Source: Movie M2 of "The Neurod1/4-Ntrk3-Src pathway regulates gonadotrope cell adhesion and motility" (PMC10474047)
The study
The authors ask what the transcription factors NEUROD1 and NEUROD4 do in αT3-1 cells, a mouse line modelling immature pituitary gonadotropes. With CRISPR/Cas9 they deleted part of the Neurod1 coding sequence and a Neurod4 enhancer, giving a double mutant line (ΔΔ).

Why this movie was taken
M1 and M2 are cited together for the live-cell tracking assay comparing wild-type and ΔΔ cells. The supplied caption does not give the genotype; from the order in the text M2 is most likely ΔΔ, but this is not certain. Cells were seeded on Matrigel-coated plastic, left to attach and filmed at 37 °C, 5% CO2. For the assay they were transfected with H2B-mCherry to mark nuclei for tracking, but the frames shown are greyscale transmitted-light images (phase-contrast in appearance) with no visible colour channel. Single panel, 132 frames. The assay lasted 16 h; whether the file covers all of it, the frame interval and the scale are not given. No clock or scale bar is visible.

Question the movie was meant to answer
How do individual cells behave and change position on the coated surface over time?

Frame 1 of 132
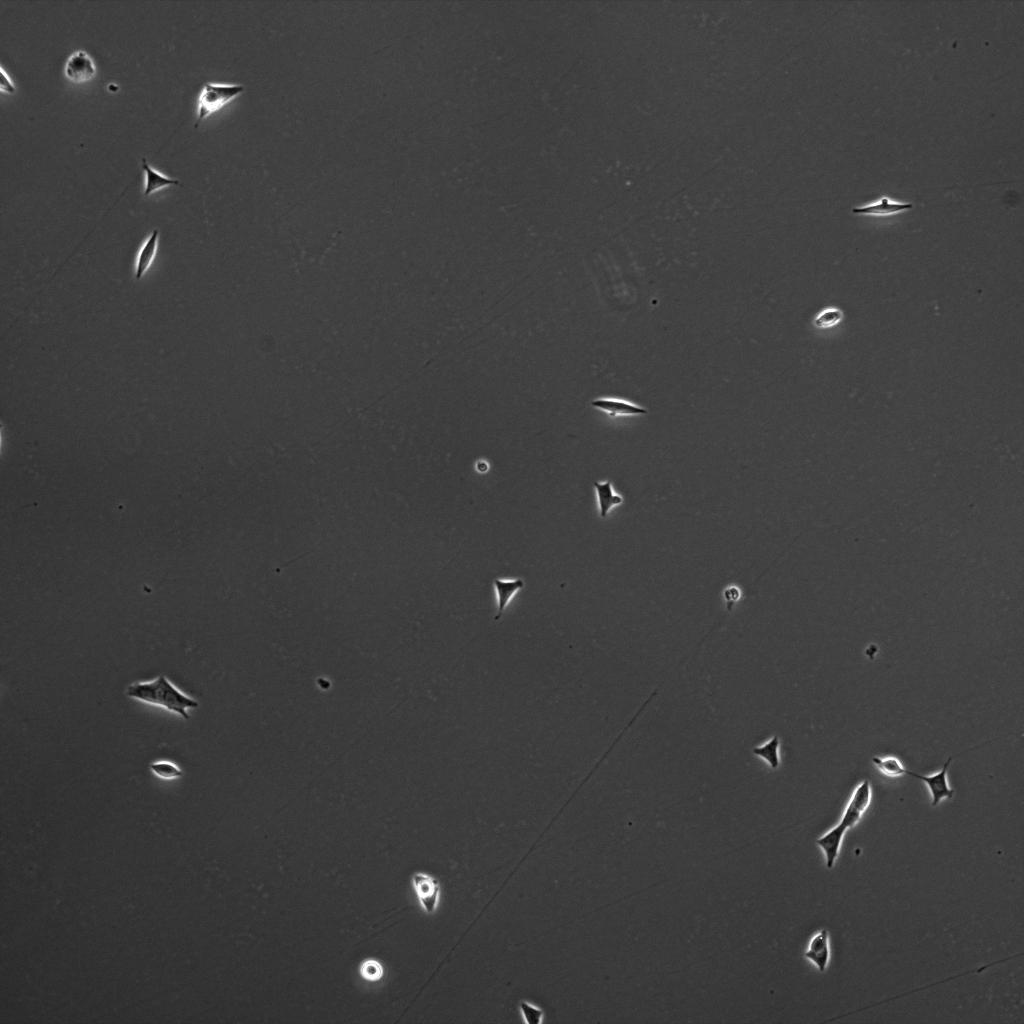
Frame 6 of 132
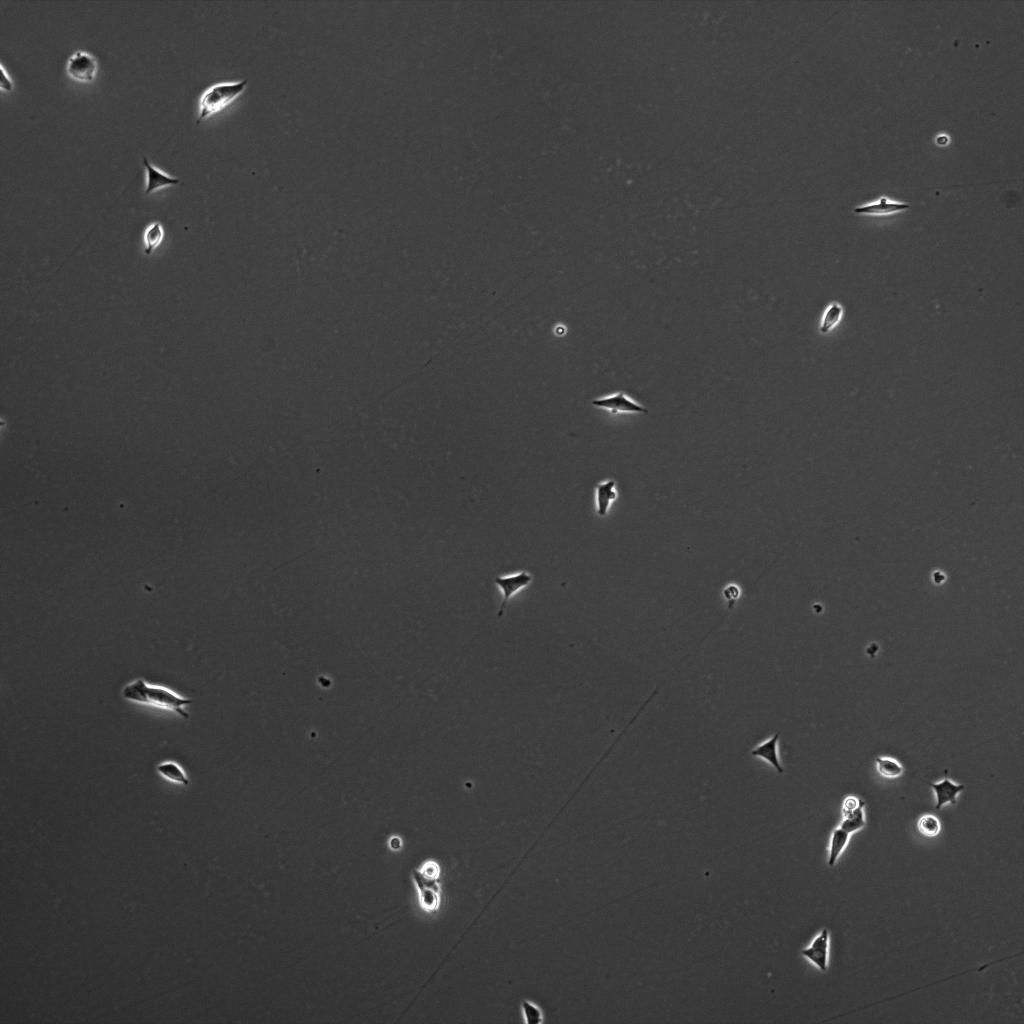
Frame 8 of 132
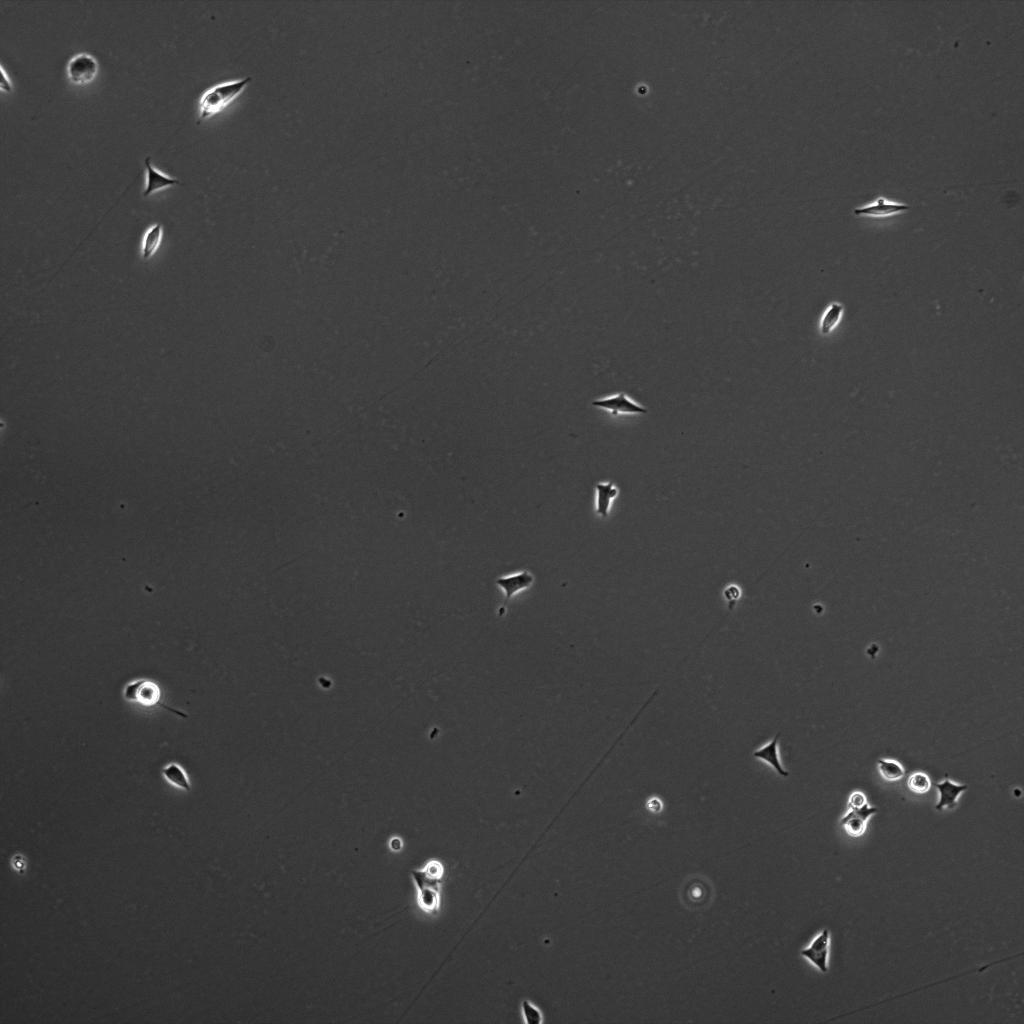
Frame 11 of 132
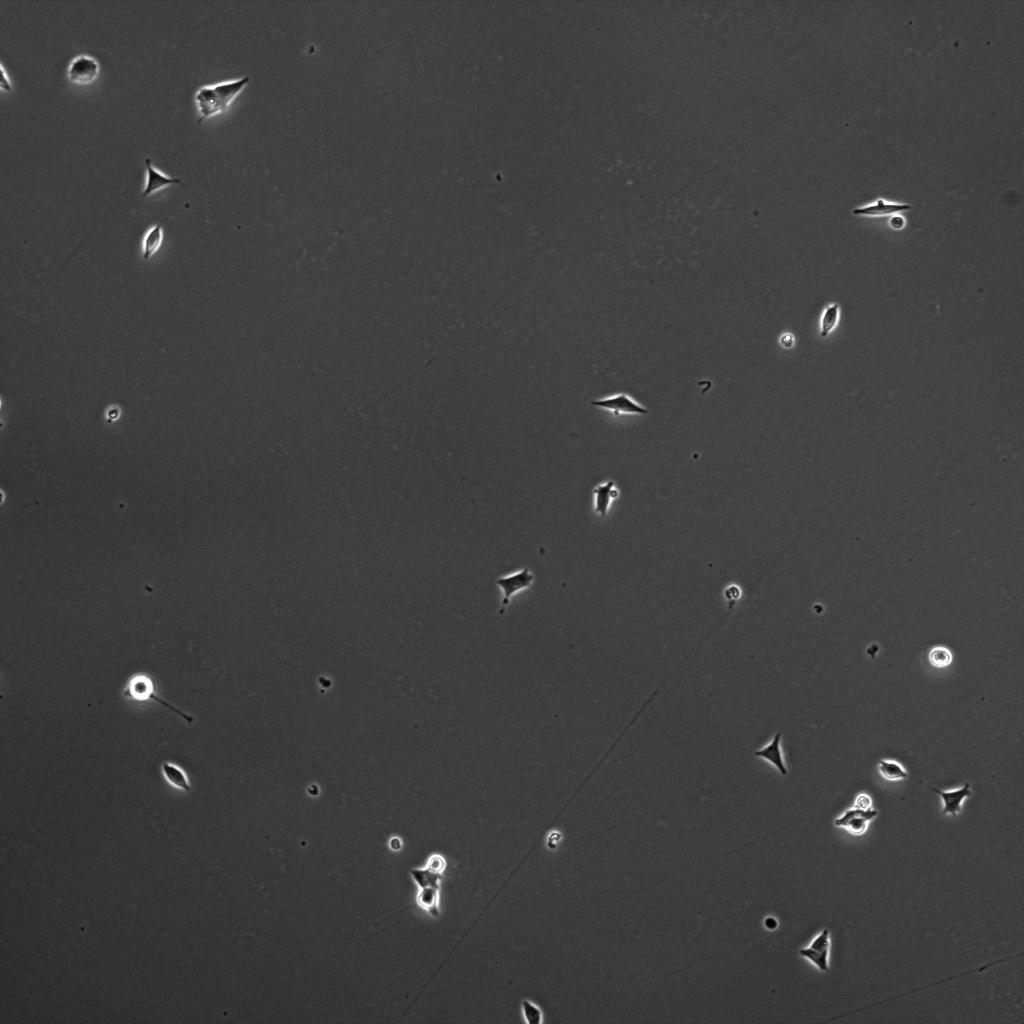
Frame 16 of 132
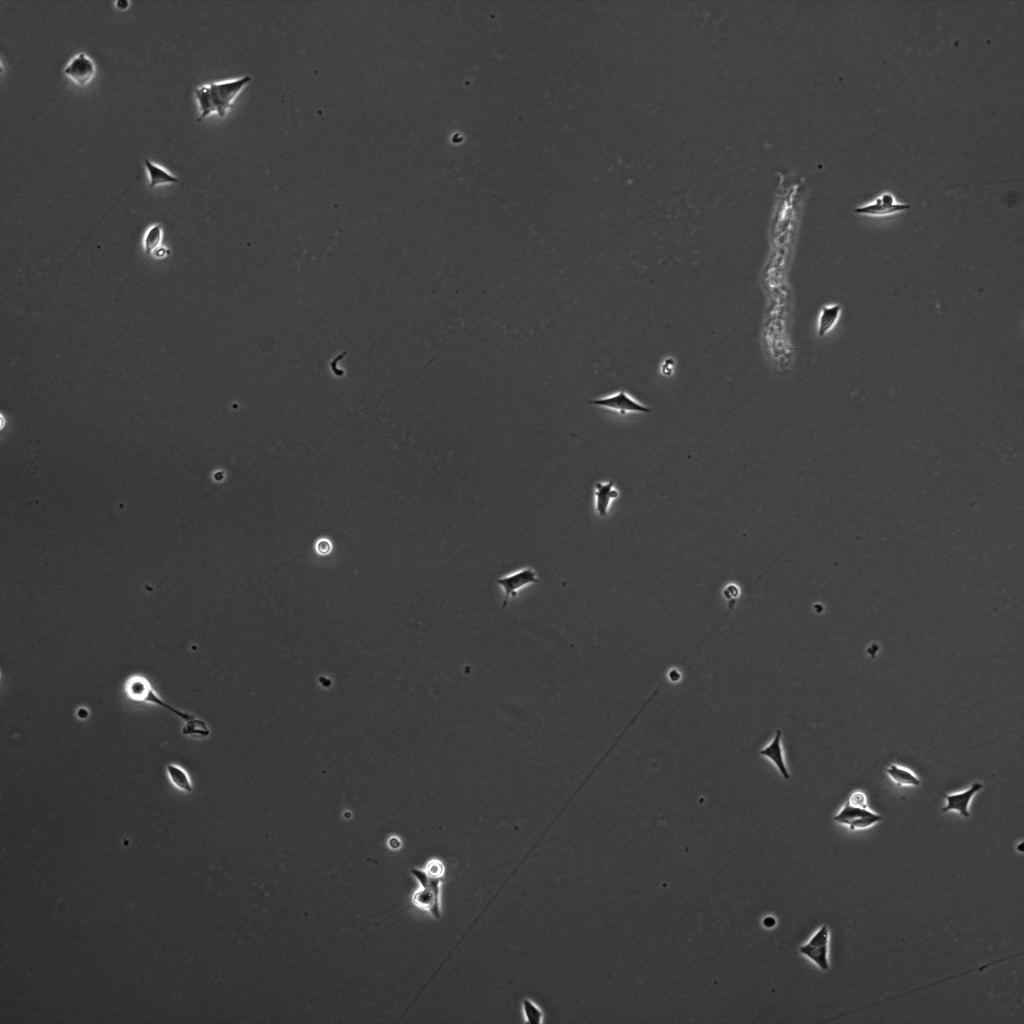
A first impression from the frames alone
The split at frame 27 could be a real division, with the 'passenger' being the original upper cell. Seen: two spindles lie end to end at frame 1. By 4–6 the upper one is much shorter and a round bright body sits where its bulk was. The lower one is a ball by 8, the notes record two brief lobes before 16, and then a flat bow-tie shape thins at its waist and separates at 27 into two short spindles of similar size, one carrying the round body. The notes assumed the spindles were the original pair and the passenger was an extra body. Inference: the upper cell may instead have rounded and shrunk into the passenger, while the lower cell divided and its daughters were pulled apart by traction after respreading. That would add a completed division and identify the passenger as a cell or corpse. The body could equally have arrived from the medium, since free balls drift nearby at 6–8.

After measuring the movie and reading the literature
Cell pinches in two, then looks whole again
The two cells that part at frame 27 are most likely the two neighbours present at the start, the lower of which had rounded up, pinched into two lobes for one frame and returned to one outline; nuclei, which would prove it, are not in the file.

What cannot be tested comes first. Neither movie carries a nuclear channel, so mitosis, nuclear number and the identity of the 'passenger' are inferred from outlines.

The described shapes are there: the lower spindle becomes a ball at 7, shows two lobes at 14, has one outline by 16, and a bow-tie breaks at 27. The proposal that the upper cell died into the passenger while the lower cell completed division is not supported. By frames 5-7 ring, dark spread upper body and lower spindle are separately visible. The dark body precedes the lower cell's rounding and draws out two tips during 8-13, as a living cell would (inference). The parted cells (1234 px, and about 1595 px with the passenger) suit two whole cells better than halves of a 1155 px cell. That argument is weak, since one undivided-looking cell grew from about 1380 to 2000 px by spreading.

A control in M1 matters more. Two separate cells collide at 83, look like one ball until 96, then form a dumbbell and part at 112. One event is enough to show that a bow-tie split need not be a division.

For the lobes I compared ten roundings of cells clear of a spread partner. Five showed lobes (M2 at 34, 79, 107; M1 at 53-54, 21-22) and five did not. All five lobed cells returned to one outline within about four frames. This speaks for an abortive furrow, but with limits. Only two of the five were then seen to respread as one cell; two stayed round to the end and one drifted out of view. Rounding without lobes is equally common, so a ball is not proof of mitosis. A waist measurement failed its positive control and was dropped; aspect ratio followed the lobes. A crowded M2 cell at 97 looks most like the target.

My reading, at about 50%, is that the lower cell attempted division, its lobes merged, and it later left its original neighbour. Rounding without mitosis gets 25%, the first reader's version 15%, three cells with two inseparable 10%. The passenger landed or was shed; neither is seen.

The paper uses these movies for motility only, and its live-tracking figures (3, 6, S4) plot tracks, displacement and speed. Furrow regression is established, most closely in hepatocytes (PMC11090133), and traction-driven parting in fibroblasts (PMC5823655). What remains new is small: the outline sequence in five cells of this line, in both movies, cause unknown. The red channel would settle it.

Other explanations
(1) No mitosis, about 25%: the lower cell rounded, blebbed and respread. For: 5 of 10 roundings lack lobes, and cells here flip shape in one frame; target lobes last one frame. Against: 7-frame ball, then two lobes, as in the other lobed cells (4-9 frames round).
(2) First reader's version, about 15%: upper cell became the passenger, lower cell divided and its daughters parted at 27. For: the upper cell contracts as the body appears; lobes do occur at 14; delayed parting by traction is documented (PMC5823655). Against: a live-looking dark upper body coexists with the ring at 5-13; the parted cells (1234 px and about 1595 px with passenger) are large for halves of 1155 px, though spreading could inflate them.
(3) Lower cell divided and three cells remain, two of them inseparable by eye, about 10%: not excluded without nuclei.
Passenger: landing or shedding undecided. For landing: a free ball leaves (371,974) as one appears on the bottom-centre cell at frame 2. For shedding: irregular bright lumps on the upper cell at 3-5. No landing is seen. Stage drift or a splice is unlikely: neighbours keep their places over frames 1-4.

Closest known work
Nearest: PMC11090133 (passages opened): human hepatocytes start cytokinesis normally, then regress the furrow and become one binucleate cell, shown with nuclear and membrane markers. Same outline sequence; here no nuclei, another cell type. PMC4571092 (passages opened): fibroblasts on soft matrix fail after a long-lived bridge; here lobes last 1-2 frames. PMC5823655 and PMC6702736, passages opened: unseparated daughters later pulled apart by traction, the best support for the first reader. PMC5412395 (passages opened): v-Src causes furrow regression; no Src test here. PMC10620154 (not opened, abstract only): light causes mitotic defects. Left as new: only that this outline sequence occurs in alphaT3-1 cells in these two movies; my searches found no report of it.

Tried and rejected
A waist-width test failed its own positive control: it gave about 1.0 at frames 34, 79 and 53 where lobes are plain by eye, so it is not used; aspect ratio did detect them. Aspect ratio is not specific either: an unlobed M2 ball next to a dark particle reads about 1.6 because the outline includes the particle. Ring fits for the lower and free balls were unstable, so sizes are not compared. Dark-core area was too threshold-sensitive. A small ring at (481,465) was considered as the passenger's source and rejected because a matching ring still drifts elsewhere in frame 2. The M1 dumbbell at 97-112 looked like a completed division until a wider crop showed two cells merging. First comparator crops were mis-centred. Attached-object counts (M2 18 to 17, M1 11 to 10) merge touching cells. Rounding events came from a ball detector plus eye, so short, edge or clustered ones are missed.

